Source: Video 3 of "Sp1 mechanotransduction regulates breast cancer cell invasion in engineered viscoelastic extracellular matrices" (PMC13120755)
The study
The authors embed mammary epithelial and breast cancer cells in 3D alginate-collagen I hydrogels whose stiffness (soft or stiff), stress relaxation (slow or fast) and collagen density (low or high) are set independently, giving eight matrix conditions, and compare cell shape, invasion, migration and gene expression.

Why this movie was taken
It belongs to the single-cell migration assay. Human MDA-MB-231 metastatic breast cancer cells, untreated, were labelled with the membrane dye R18 (white) and filmed from day 2 after encapsulation. The file has no descriptive caption; from the text and video order the matrix is fast relaxing, most likely soft with low collagen (inferred). Single panel: confocal, 10x air objective, maximum projection of a 100 µm thick stack. The paper states about 16 h of recording; the printed clock runs only from 0:00:00 to 0:01:05, apparently one second per frame, so it is probably not real time. Scale bar 200 µm.

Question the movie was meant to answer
How do individual cells behave in this matrix over time, in shape and in position?

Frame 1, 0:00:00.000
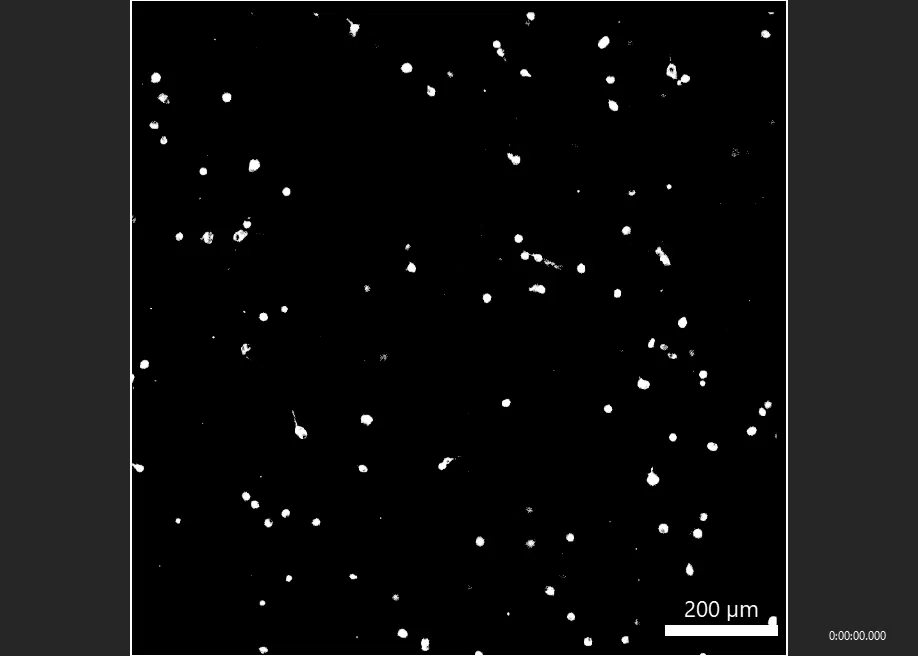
Single MDA-MB-231 cells sit about two days after encapsulation in an alginate-collagen I gel, and most are still rounded, with only a minority polarised. Alginate presents no adhesion ligands and is not degraded by mammalian enzymes (PMC6175826), so the collagen fibres supply the grip while the alginate mesh confines the cell. In fast-relaxing gels the crosslinks can rearrange under load, so a cell that pushes with actin protrusions or pulls with actomyosin can, in principle, open space without cutting it. These mesenchymal-like cells lack strong cell-cell junctions, which fits their scattering as individuals here, with a few close pairs that may be recent daughters or only overlap in the projection.

R18 inserts into membranes, so it outlines cell shape but does not report adhesion or force. Most cells are compact spheres about 12–21 µm across, close to the suspended size. A few have broken symmetry: one pear-shaped cell extends a thin process roughly 30 µm long, and others are elongated or carry short tails. Such a process could be a leading protrusion probing collagen or a trailing retraction fibre; one frame cannot tell. Faint, speckled bodies may be poorly labelled, deeper or dying cells. The movie will test whether rounded cells start to protrude, and whether protrusion becomes displacement.

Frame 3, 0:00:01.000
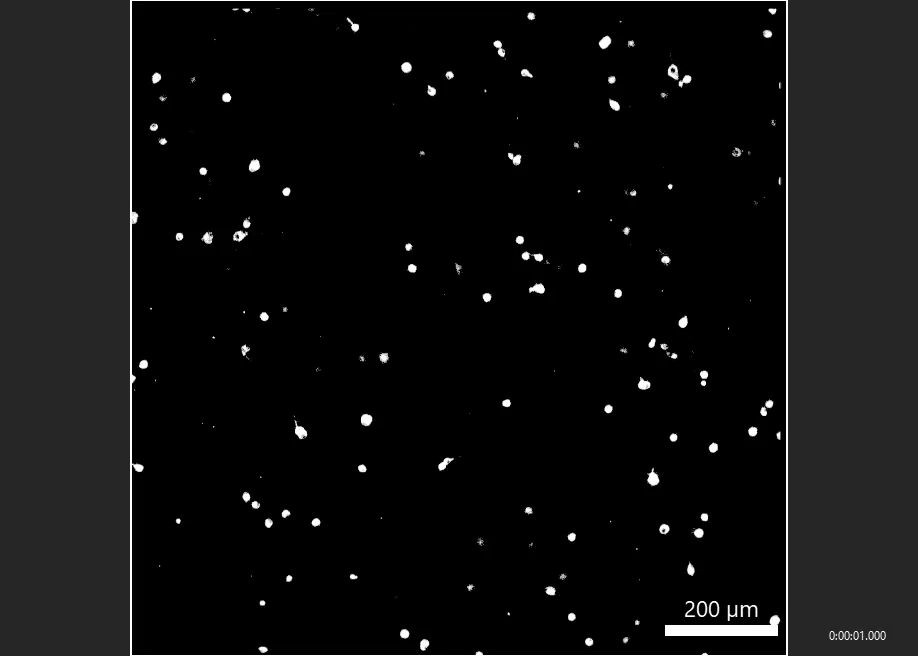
A few cells withdraw their extensions while nearly all cell bodies stay in place, so shape is changing faster than position. If about 16 h is spread evenly over the movie, this step is roughly 15 min, ample time for actin-based processes to grow or collapse. The pear-shaped cell's process shortens by about a third, to roughly 20 µm, with no clear advance of the body. That would fit a probe that failed to hold on collagen and was pulled back by actomyosin, though a retracting tail remains possible. An elongated cell to the right of the central pair now looks compact, and the speckled trail beside that pair has largely faded.

Several scattered cells brighten while others dim without moving, probably because the imaged depth shifted slightly and cells near the stack's edges entered or left it. Part of the apparent rounding could share that cause, and some faint bodies noted earlier were probably edge-of-stack cells rather than dying ones.

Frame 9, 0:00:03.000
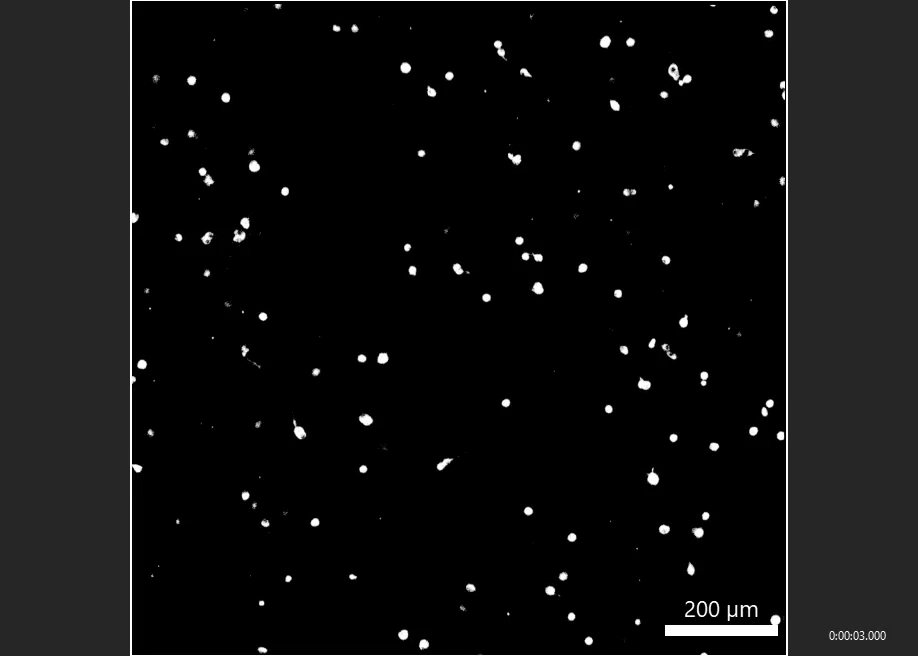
The cells keep remodelling their edges without travelling: those that can be followed throughout stay within about a cell diameter of where they were, and most remain spherical. Left of centre, one irregular cell gains a thin, beaded thread reaching roughly 33 µm from its edge where only a stub showed before, while its body holds still. That fits a slender actin-based protrusion reaching along collagen, although a process already present could simply have come into the imaged depth. The pear-shaped cell keeps a short process and does not advance. In the central group, one elongated cell loses its side extension and becomes more compact, so protrusion and withdrawal occur side by side in different cells.

Many round cells brighten steadily in place as others fade, which supports the depth shift suggested earlier, so newly visible cells are not evidence of invasion or division. Confinement, weak collagen grip or too little time to polarise could each explain the lack of displacement so far.

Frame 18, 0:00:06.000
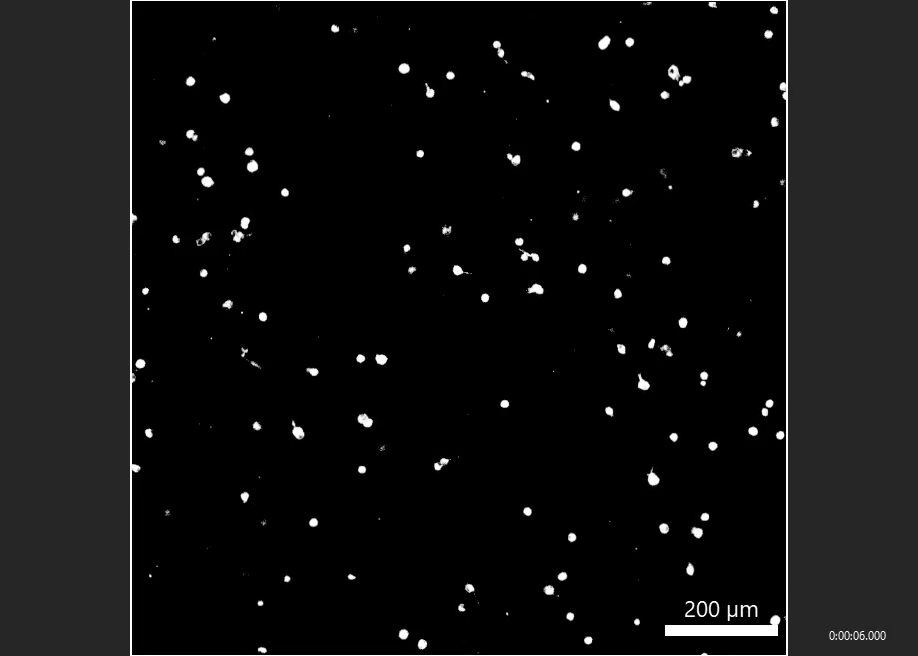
More cells now send out short processes, but they reverse them within a few frames, so the population is probing the gel without travelling. Near the centre, one cell stretches a pointed lobe sideways and a neighbour shows a new thin process, while to the right another lengthens a spike from a stationary body. Left of centre, a round cell elongates, becomes jagged, then compacts again, and the pear-shaped cell's process lengthens to about 30 µm and withdraws. Such cycles fit actin-driven protrusions or blebs that fail to hold on collagen and are pulled back by cortical tension. In alginate gels with basement-membrane ligands, MDA-MB-231 cells also made oscillating protrusions before moving (PMC6175826).

Below that jagged cell, one oval cell becomes two-lobed. Division could explain this, but a bulge or overlapping cells are equally possible until the lobes separate or merge. The beaded thread has thickened into a small spindle, about 20 µm long, while the body that sent it out shrinks and fades. Cytoplasm may be moving along the thread; alternatively, the depth shift is hiding one end of a long cell and revealing the other. Round cells still brighten or fade in place, consistent with that shift.

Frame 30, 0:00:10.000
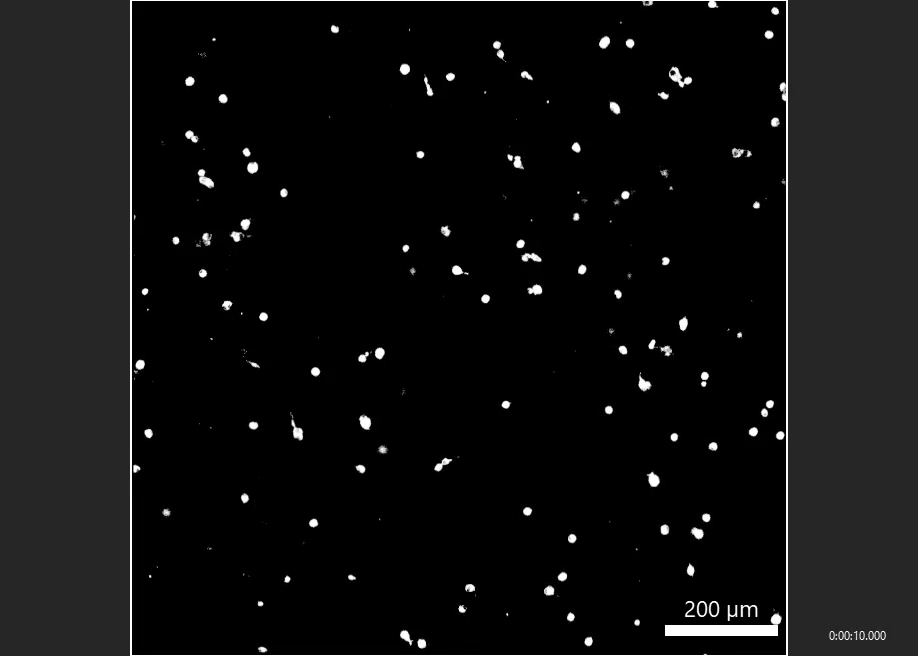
The cells keep probing, and a few now sustain a protrusion rather than reversing it at once. In the lower left, the pear-shaped cell rebuilds its process step by step from a stub to roughly 30 µm, its length at the start, while its body narrows without advancing. Near the top, a cell with a short stub draws out into a spindle about 40 µm long, and at the bottom edge a round cell grows a tapered tail. Persistent growth like this fits actin-driven extension that has found some collagen grip, but traction has not yet pulled these bodies forward.

The threaded cell left of centre may be an exception: its original body has almost vanished and the spindle at the thread's end, about 33 µm away, is now the bright part. Either the cell has poured itself along the thread or depth drift hides its first end; one projection cannot decide.

Other cells withdraw: left of centre, one loses its side tail and becomes spherical, and in the lower right one drops its upward process. The jagged cell, now smooth, shifts about 10 µm, roughly half a cell diameter, while its smaller neighbour puts out a short projection toward it.

The two lobes of the cell below that pair merge into one oval body, which argues against division and favours a transient bulge or overlapping cells.

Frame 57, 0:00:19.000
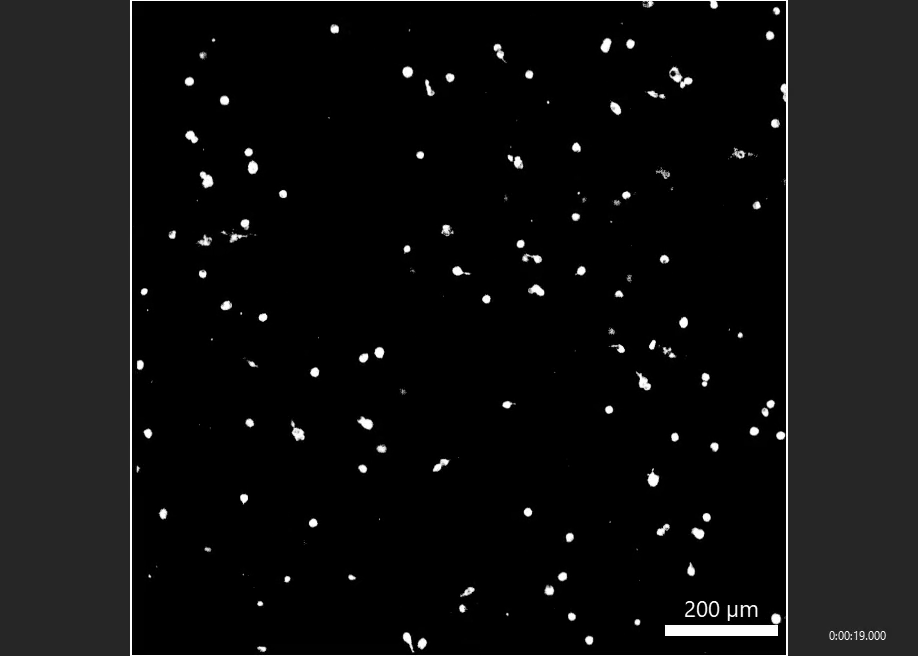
The cells become more active at their edges but still do not travel: bodies followed through this interval stay within about a cell diameter over what is probably two hours. In the lower left, the pear-shaped cell's process fluctuates and then shortens to a stub of about 13 µm while its body turns jagged, so the collagen grip did not last. The spindle near the top shortens only slightly, whereas a tailed cell to its right rounds up.

Elsewhere, round cells break symmetry: one right of centre grows a sideways spike, one near the bottom draws into a spindle, and the bottom-edge cell lengthens its tail. In the lower right, one round cell stretches and pinches into two joined lobes, which could be division or a cell squeezing through a narrow gap. At upper left, a speckled cell extends thin lateral processes spanning roughly 60 µm.

Near the centre, one cell withdraws its short process, rounds up, then extends again from the same side. This suggests a retained polarity or a collagen fibre offering a repeated path. The smaller neighbour left of centre briefly reaches the larger cell before both round up apart, so no lasting junction is evident.

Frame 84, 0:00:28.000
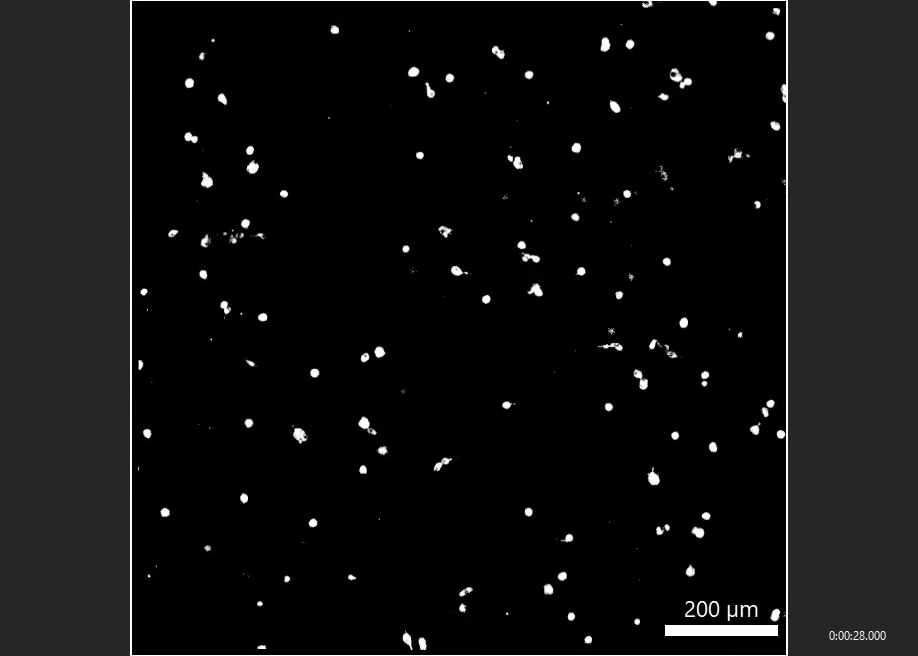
The cells now convert some protrusion into small, local body shifts, though over what is probably another two hours none clearly travels beyond a cell diameter. Near the top, one round cell bulges toward its neighbour, then its body moves about 12 µm into that space and stops. This fits contractility-driven bulging into gel that yields, with no stretched process needed, though passive rearrangement of the matrix could also shift it.

Below the close pair left of centre, one cell pushes out a speckled lobe through a thin neck on the side away from the pair, and the two parts together now span about 40 µm while the main body hardly moves. Right of centre, the cell that had grown a sideways spike extends it until cell and spike together span about 44 µm, so reach still exceeds traction. Below it, a pear-shaped cell's pointed end swells into a second lobe, leaving two joined bodies, and the lower-right cell that had pinched is now two unequal lobes linked by a faint bridge. Cytoplasm pushed through a narrow gap could produce these hourglasses; division or a second overlapping cell remains possible, as R18 does not show nuclei.

The central cell again withdraws and re-extends on the same side, strengthening the case for retained polarity or a guiding fibre. The speckled upper-left cell's processes break into beads, suggesting thinning or fragmentation rather than productive spreading.

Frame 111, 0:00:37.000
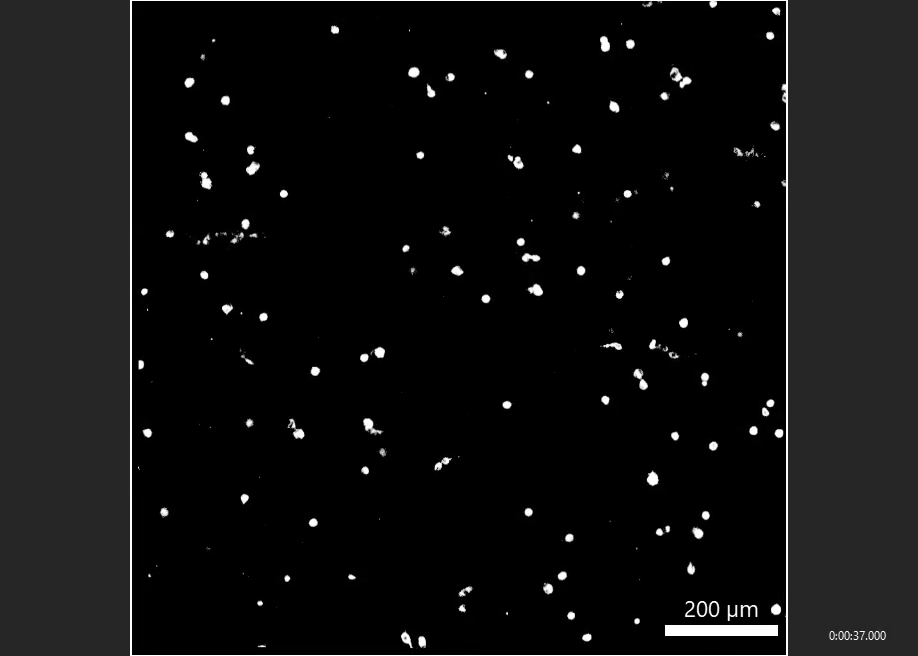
The cells keep cycling between probing and rounding, with small body shifts and still no sustained travel over what is probably another two hours. Below the close pair left of centre, the necked cell keeps its speckled lobe and stretches it further away from the pair, ending with a thin spike, while its main body has begun to lean only a few micrometres that way. A protrusion held this long is a candidate for collagen grip. In the lower left, the jagged, formerly pear-shaped cell throws out a thin process of about 25 µm on its old side, then its outer end swells into a speckled lobe. Cytoplasm may be flowing outward through a narrow neck, but the body has not followed.

A round cell above it sprouts a short projection and soon reabsorbs it, while the central cell again loses its process. Right of centre, a compact round cell shifts about 14 µm, some 10 µm of it in a single step just after a faint bulge appears on its leading side. That fits a bleb or contractile burst into gel that yields.

The speckled upper-left material now forms a beaded strand roughly 110 µm long as its brighter bodies fade, probably involving more than one cell. Fragmentation remains plausible; its sideways alignment with other speckled cells could reflect collagen orientation or scan distortion.

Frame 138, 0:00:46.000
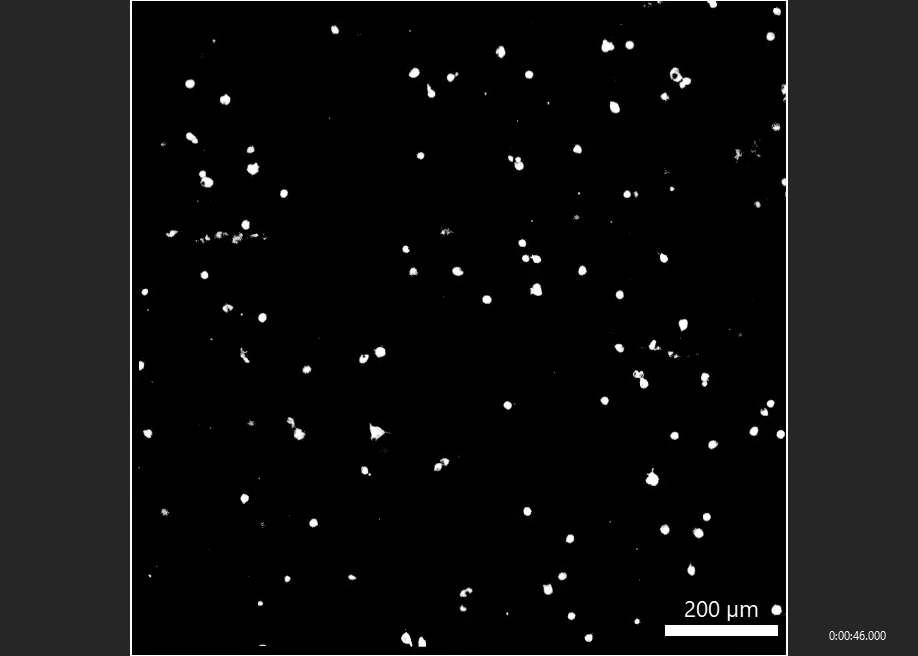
At least one cell now completes a movement step: its body follows its protrusion. Below the close pair left of centre, the cell with the long-held speckled lobe first elongates along it, then gathers into a triangular body about 20 µm further that way, roughly one cell diameter over probably two hours. This is what actomyosin pulling against a held protrusion would produce, in a gel that yields or already has space. Part of the shift is the body filling its own extension, as the centre of cell plus lobe moves only about 14 µm, so it is not yet sustained migration.

To the left of that pair, the round cell that had just reabsorbed a projection elongates sideways, shifts about 15 µm early on, rounds up and then stays put, like a short burst of contractility. Further left, the spindle at the former thread's end stretches back toward where its body first stood.

Elsewhere, grip still fails. Right of centre, a spindle-shaped cell shortens and re-extends its long process, then collapses into a sphere. Near the centre, a cell extends and withdraws a short process. The two lobes in the lower right rejoin into one body, so they were not daughters of a completed division. The beaded upper-left strand persists almost unchanged, suggesting stable remnants or processes rather than active spreading.

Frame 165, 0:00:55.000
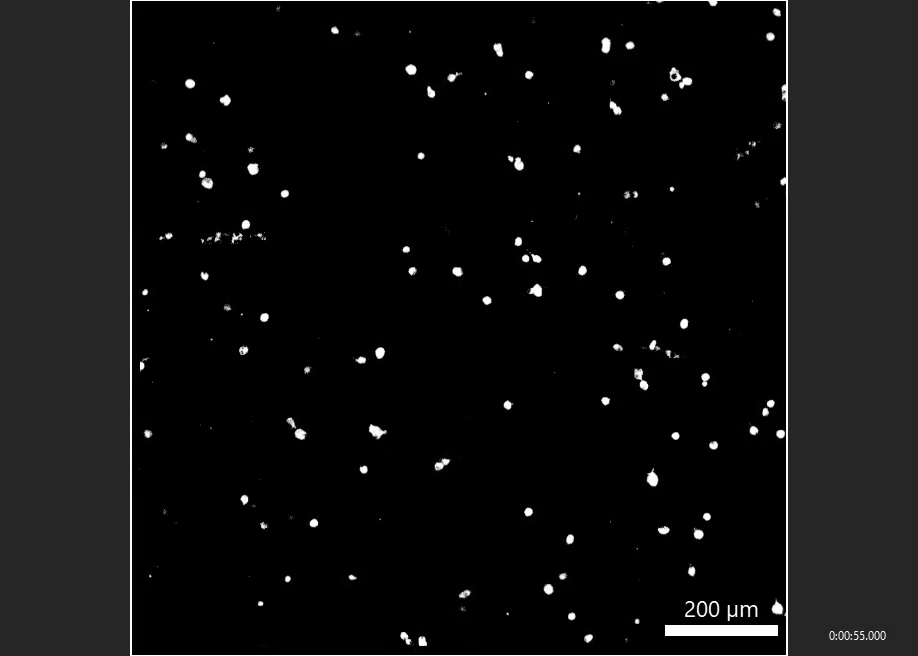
The cell that had just completed a movement step now stalls: it keeps its new position over what is probably another two hours, changing from triangular to irregular while it briefly extends a short process and draws most of it back. One successful pull therefore did not start sustained migration, perhaps because grip was lost or the gel ahead did not open.

In the left half, the once-threaded cell gathers from a speckled, elongated shape into a compact body, shifting about 10 µm and ending almost where its body stood at the start. A round trip of some 30 µm each way would be the largest excursion here, but a long cell whose two ends passed in and out of the imaged depth could look the same.

Elsewhere, cells reshape in place. In the close pair left of centre, the smaller cell grows a short projection away from its larger neighbour, again without moving off. At the top, right of centre, an oval body stretches toward two joined lobes. Two touching lobes had stood there from the first frame before merging, so this looks more like overlapping neighbours or a reversible bulge than division. At the lower right edge, a round cell forms a pointed tip, while a teardrop cell right of centre rounds up.

The beaded strand barely changes, still favouring stable remnants or processes over active spreading.

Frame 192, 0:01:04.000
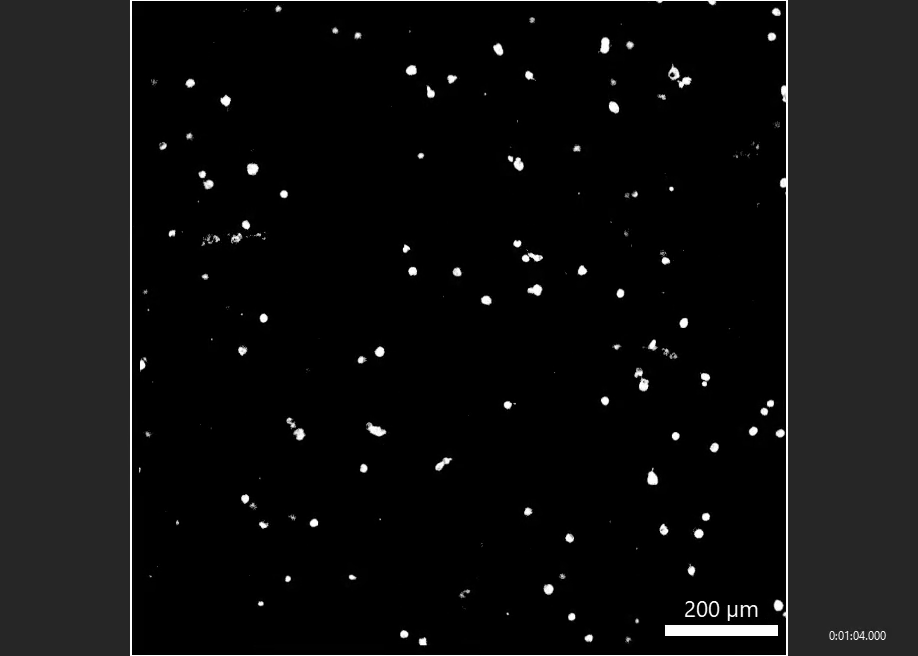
The cell that had stepped and then stalled now polarises again. Below the close pair left of centre, it stretches from an irregular body into a spindle about 38 µm long, but its centre barely moves. Actin-driven extension has probably resumed without enough grip, or enough opening in the gel, for actomyosin to pull the body forward. Further toward the centre, a two-lobed spindle about 37 µm long smooths its outline. It has been elongated since the first frame and has shifted less than 5 µm, so lasting polarity alone does not carry that cell through the gel; two overlapping cells could also give this outline.

Other cells retract: the smaller cell of the pair withdraws its projection, rounds up and then puts out a short one again, and the lower-right cell loses its pointed tip. The two-lobed body at the top, right of centre, becomes a single oval again, favouring a passing bulge or overlap over division. Several left-hand cells fade gradually in place while others that vanished early return at their old sites, which fits a depth drift partly reversing rather than death.

As the recording ends, most cells remain rounded and close to where they began. Poor traction, lack of space or, in cells that rarely protruded, failure to polarise could each limit migration here.

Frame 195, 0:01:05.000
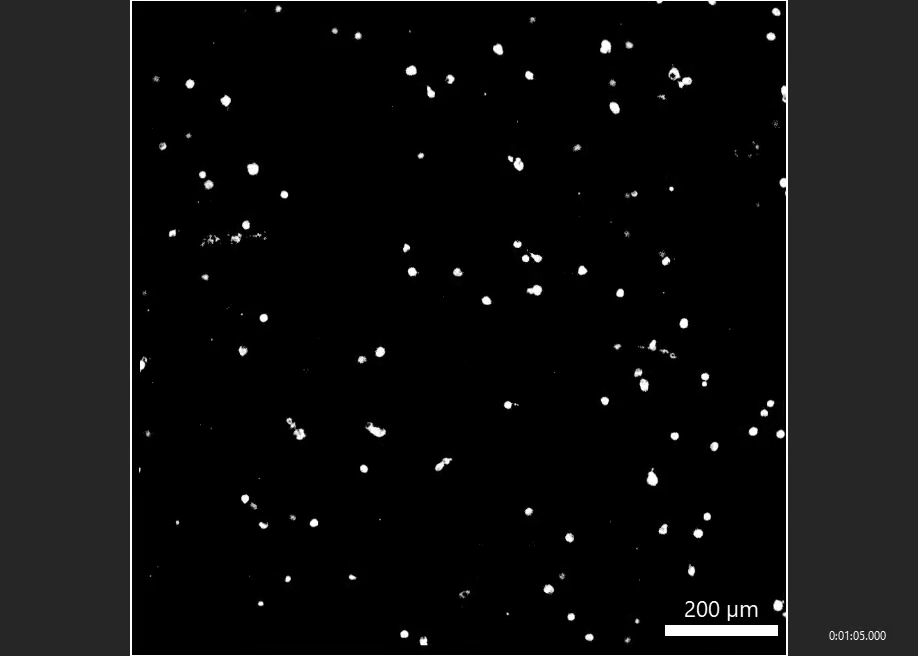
The cells hold their positions in this last step, probably about 15 min, and only a few edges change. Near the top right, an oval cell shortens from about 32 to 26 µm. Right of centre, the larger cell of a touching pair smooths its ragged upper edge, and lower down an oval cell becomes irregular, all without clear displacement. Small cortical rearrangements or a slight depth change could cause this, so none counts as movement. The spindle below the close pair left of centre keeps its shape, meaning its polarity outlasts one frame but still does not pull the body along. So short a step would reveal only a few micrometres of migration in any case.

Many cells stayed round and rarely protruded, so failure to polarise may limit migration as much as poor traction or lack of space. Separating these would need markers for actin, adhesions and matrix deformation, which a membrane dye cannot supply.

